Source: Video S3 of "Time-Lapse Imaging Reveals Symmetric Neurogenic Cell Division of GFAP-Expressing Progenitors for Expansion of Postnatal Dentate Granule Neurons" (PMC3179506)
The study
The authors culture hippocampal slices (350 µm thick) from early postnatal transgenic mice and film GFAP-expressing progenitor cells in the dentate gyrus (hilus and subgranular zone), to learn how they divide and what their daughters become. After filming, slices are fixed and stained for glial, progenitor and neuronal markers.

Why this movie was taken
It follows one eGFP+ cell and its daughters in a slice from a P6 mGFAP-eGFP mouse, with no drug treatment described. The grey signal is eGFP driven by the mouse GFAP promoter; it fills the cell and falls if promoter activity falls. Single panel, confocal, 40× objective; z-stacks were taken every 2 or 4 h (7 frames from −2 to 10 hr fit 2 h steps). Time zero is defined as the time at which the cell divides into two. Arrowheads mark the mother cell and daughter cells. The slice was fixed at 10 h. No scale bar is visible in the frames supplied; whether frames are projections or single planes is not stated.

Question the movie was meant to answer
How does a GFAP-eGFP+ cell divide, and how do its two daughters compare in shape, position and eGFP signal over the following hours?

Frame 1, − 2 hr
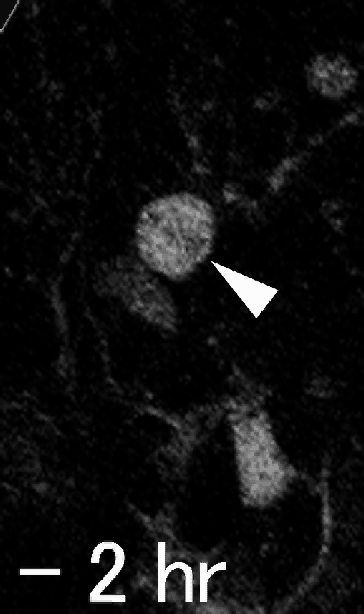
The early postnatal dentate gyrus is still building its granule cell layer, and GFAP-expressing progenitors in the hilus and subgranular zone supply much of that growth. From other work, these cells can self-renew or give rise to neuronal precursors and glia, but before P7 GFAP-positive hilar cells lack the radial orientation of adult stem cells (PMC4423450). The mouse GFAP promoter drives eGFP here, so brightness reports promoter activity only with a lag: eGFP is stable, and both daughters should inherit the mother's pool at division. An early difference between them could therefore reflect unequal volume or depth, as well as changed transcription.

Two hours before division, the marked progenitor is a nearly spherical, strongly eGFP-positive soma with no clear process. Its neighbours give a contrast: a dimmer, elongated soma lies against it, and a tapered bright cell further away sits among fine eGFP+ fibres, probably glial processes. The round shape fits a cell preparing for or in mitosis, when cortical tension rounds a cell up (PMC7423972), but its earlier shape was not filmed and there is no chromatin marker. Two faint fibres end close to its rim on the side away from the elongated soma; one could be a thin process of its own. The eGFP signal shows that the promoter has been active recently, but says nothing yet about the daughters' fates.

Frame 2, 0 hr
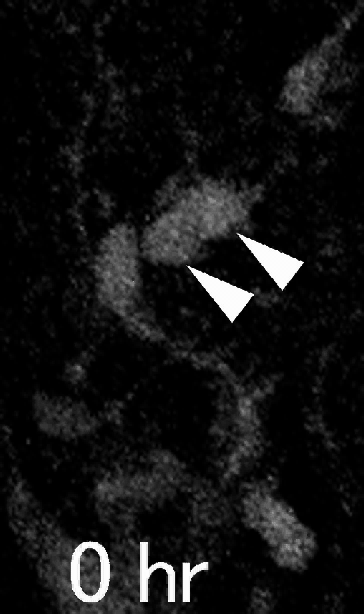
The progenitor has divided: the single round soma has given way to two daughters pressed together end to end, with a shallow notch between them. This supports the earlier reading that the mother was round because of mitosis. Spindle assembly, chromosome separation and furrowing all fell within the unseen 2 h. The daughters' close contact fits recent cytokinesis, but eGFP cannot show whether a midbody bridge still joins them.

Both daughters carry substantial eGFP, as expected if they share the mother's cytoplasm. The outer one, farther from the elongated neighbour, is about a fifth brighter and slightly larger in outline, a difference small enough to come from tilt or depth. It also has a short, faint extension at its outer end, possibly a new process or an overlapping fibre.

Both are dimmer than the mother, although division splits eGFP and volume together and so should not lower concentration. Neighbours also changed in appearance, and that elongated cell now shows a long process, so a shift in imaged depth probably contributes. Roughly equal inheritance does not yet indicate equal fate.

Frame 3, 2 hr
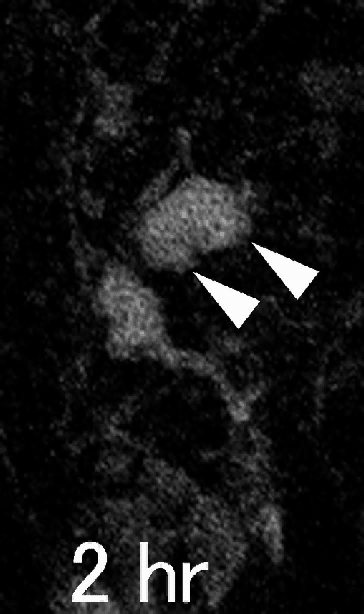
The daughters are staying together rather than dispersing: two hours after division, their somata are still broadly apposed, with the notch persisting on one side. They form a more compact pair than before, perhaps because they are relaxing from mitotic rounding and spreading against each other, although a small tilt or depth change could look the same. Cytokinesis may be complete, since sister cells often remain adhered afterwards; cytoplasmic eGFP cannot resolve their boundary.

The sisters' eGFP has become more similar, giving no sign that promoter activity has diverged, although the stable reporter would hide an early change. The faint extension on the outer daughter has not clearly lengthened, which weakens the idea of steady process growth. A fine fibre that was already faintly present on this side at division is now brighter and forked, with one branch lying along the pair, but a dark gap along much of that branch leaves its owner uncertain. It may be a process that one daughter inherited rather than newly made.

The elongated neighbour's soma now lies farther from the pair, closer to its process, possibly by somal translocation. However, the distant tapered cell has nearly faded from view, so changing imaged depth remains a strong alternative.

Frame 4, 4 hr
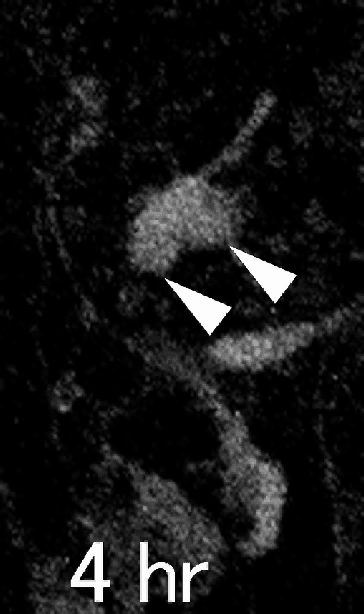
The sisters remain in contact four hours after division, but the pair now bends into a bean shape as the notch between them deepens. They may be reshaping as separate cells while still adhering, although a tilt of the pair would look similar. Their eGFP is now about equal, so neither shows a detectable drop in promoter activity.

A slender eGFP+ process now joins the pair near its junction, on the side opposite the notch, and reaches about one and a half mother-cell diameters. One daughter has probably extended it or brought it into view. It leans at a clearly different angle from the forked fibre seen there earlier, so it is not simply that fibre grown longer. Which sister owns it is unclear, and an overlapping fibre is possible.

The elongated neighbour's soma has gone from its place, while a thick cell body lies at the far end of a strand that follows the track of that neighbour's process. Somal translocation could explain this, though the soma would have covered about three mother-cell diameters in 2 h. A spindle-shaped cell has also newly appeared nearby, so cells crossing the imaged depth, or a depth shift, are equally plausible.

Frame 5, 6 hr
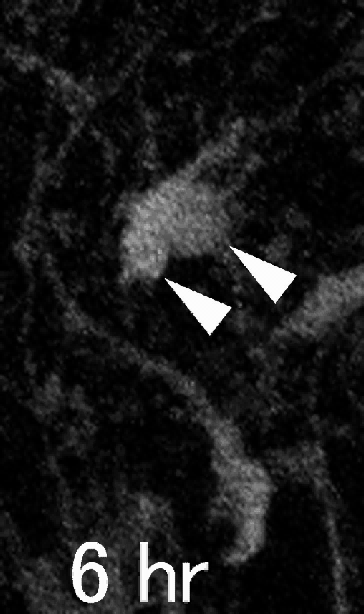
The sisters are still a joined pair six hours after division, with the notch preserved, but their eGFP signals have started to part. The sister nearer the site of the vanished elongated neighbour is now about a quarter brighter than the outer one. The change is a rise in that sister while the outer one stays nearly level, so it is no evidence of promoter shutdown; more cell thickness in the imaged depth could produce it as easily as new eGFP.

The process reported at 4 h now meets the pair through a thicker, tapering base, which strengthens the idea that it belongs to a daughter. The brighter sister's signal runs along the pair's edge toward this base, which slightly favours it as the owner. The bright part of the process looks shorter, and only a faint strand may continue beyond it, so its far end may have slipped out of depth.

The thick-bodied neighbour is slightly dimmer and other fibres have appeared, so imaging depth has again changed a little. The spindle-shaped cell has probably migrated: its soma lies roughly one body length further away, in the direction its process pointed. The thick-bodied neighbour has barely moved, and its strand now reads as one long, continuous process, giving no support for ongoing rapid translocation.

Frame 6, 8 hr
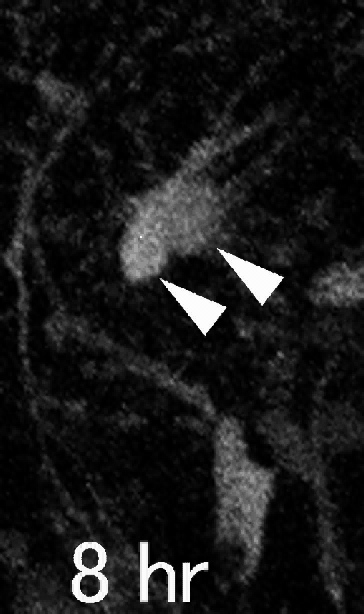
The sisters remain joined eight hours after division, and the difference between them is widening. One is a compact, rounded soma at the free end of the pair, now about 40% brighter than its sister, whose outline is softer. The bright sister has continued to rise while the other holds steady. Greater thickness or a better-focused position could explain this, so it is not yet evidence of diverging promoter activity.

The process at the pair reaches clearly further than at 6 h, but only about as far as at 4 h. The shortening between was therefore probably a detection or depth effect, and net growth since 4 h is small. The bright sister's signal continues along the pair's edge into the process base, making that sister the likelier owner, although the base also borders the dimmer one. The process seems to fork, and a fainter parallel strand begins at the dimmer sister's outer edge; it may be that sister's own process or a passing fibre.

The thick-bodied neighbour stays in place but becomes broader and more angular, with a sharper transition to its process. The spindle-shaped cell's tapered rear has withdrawn in its earlier direction of travel, consistent with continued migration. A long fibre nearby is also sharper, so some depth change persists.

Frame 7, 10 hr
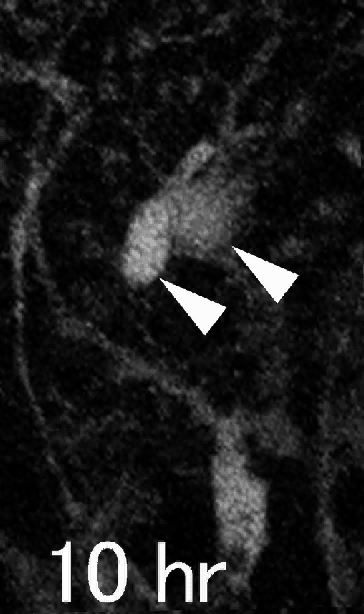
The two sisters keep the difference already present at 8 h, but their outlines now show it clearly, and they are still in contact ten hours after division. One is an elongated, sharply bounded soma, again about 40% brighter; the other is broader and diffuse at its edges. The bright sister's long axis runs into a blunt-ended, bright process, which a dark gap separates from the dim sister near its tip, strengthening the case that the bright sister owns it. The bright part of this process is only about half as long as at 8 h. Faint forked strands continue beyond the tip near where it forked before, so the far part has probably thinned or left the imaged depth, although partial retraction is possible.

The unequal eGFP could mean that GFAP promoter activity is diverging. However, GFP has a half-life of about 26 h (PMC13081926), so silencing at division would remove only about a quarter of it by now, and the dim sister has not lost signal since division. Its blurred outline suggests that it lies partly out of focus. Staining after fixation at this point would test fate; this movie alone cannot.

The thick-bodied neighbour stays in place and brightens slightly, as both sisters do, so the small rise since 8 h is probably shared imaging. The spindle-shaped cell has left its place, probably by continuing to migrate out of view.

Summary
A round GFAP-eGFP+ progenitor in the early postnatal dentate gyrus divided and left two daughters that reshaped while staying together. At −2 h the mother was a nearly spherical soma without a clear process, as expected of a cell preparing for or in mitosis; how it looked earlier was not filmed. By 0 h it had become two daughters of similar size, the outer one about a fifth brighter; mitosis itself fell between frames. At 2 h they were a compact pair. At 4 h they were equally bright, the pair bent and a slender process joined it. From 6 h the balance reversed: the inner sister became about a quarter brighter, then about 40% brighter at 8 and 10 h, while the outer sister's signal stayed nearly level. By 10 h the bright sister was elongated and probably the owner of the process, while the other was broader and diffuse. The bright part of the process shortened at 6 h, regained its 4 h reach at 8 h and was about half as long at 10 h. Nearby, a spindle-shaped cell probably migrated from 4 h onward, while changing imaged depth altered which cells were visible.

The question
The movie answers partly. The −2 and 0 h frames show one round cell replaced by two similar daughters, so the division looks roughly equal in size and inherited eGFP; spindle orientation and cytokinesis were not captured. The daughters stayed in contact and near the division site through 10 h. Their eGFP signals parted from 6 h and their shapes from 8 h, ending with one compact, elongated and brighter sister. Whether eGFP expression truly diverged is unresolved. The difference came from one sister brightening, not from the other losing signal, and the dim sister may be partly out of focus. GFP's half-life of about 26 h (PMC13081926) would let even a silenced promoter lower the signal by only about a quarter in 10 h. These frames cannot show whether the daughters' fates were the same or different; the post-fixation staining could.

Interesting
1. A process appeared at the pair by 4 h, although the mother showed no clear one at −2 h. A daughter may rebuild polarity soon after mitosis. But faint fibres ended near the mother's rim on that side from the start, and the reach of the process later rose and fell without clear net growth. I am moderately sure that it belongs to the bright sister, less sure that it grew anew. Sparse membrane labelling with 10–15 min z-stacks would show whether it is new or a thin inherited fibre.

2. The sisters stayed in contact for 10 h while the spindle-shaped cell probably moved away. In the two other GFAP-eGFP+ pairs filmed in this study a clear gap opened between the sisters by 6 to 8 h, at least for a time, so lasting contact is not a rule. Retained adhesion or a persistent midbody could hold this pair, or the cells may simply not be motile yet. Contact in the images is fairly certain, its cause unknown. Midbody and cadherin labelling, or cadherin blockade, could test this.

3. The elongated neighbour's soma vanished between 2 and 4 h as a thick cell body appeared at the far end of a strand on the same track, suggesting somal translocation over about three mother-cell diameters. Confidence is low: a tapered cell lay near that site at −2 h, so it may have returned to view. Nuclear labelling and faster volumetric imaging would distinguish these.

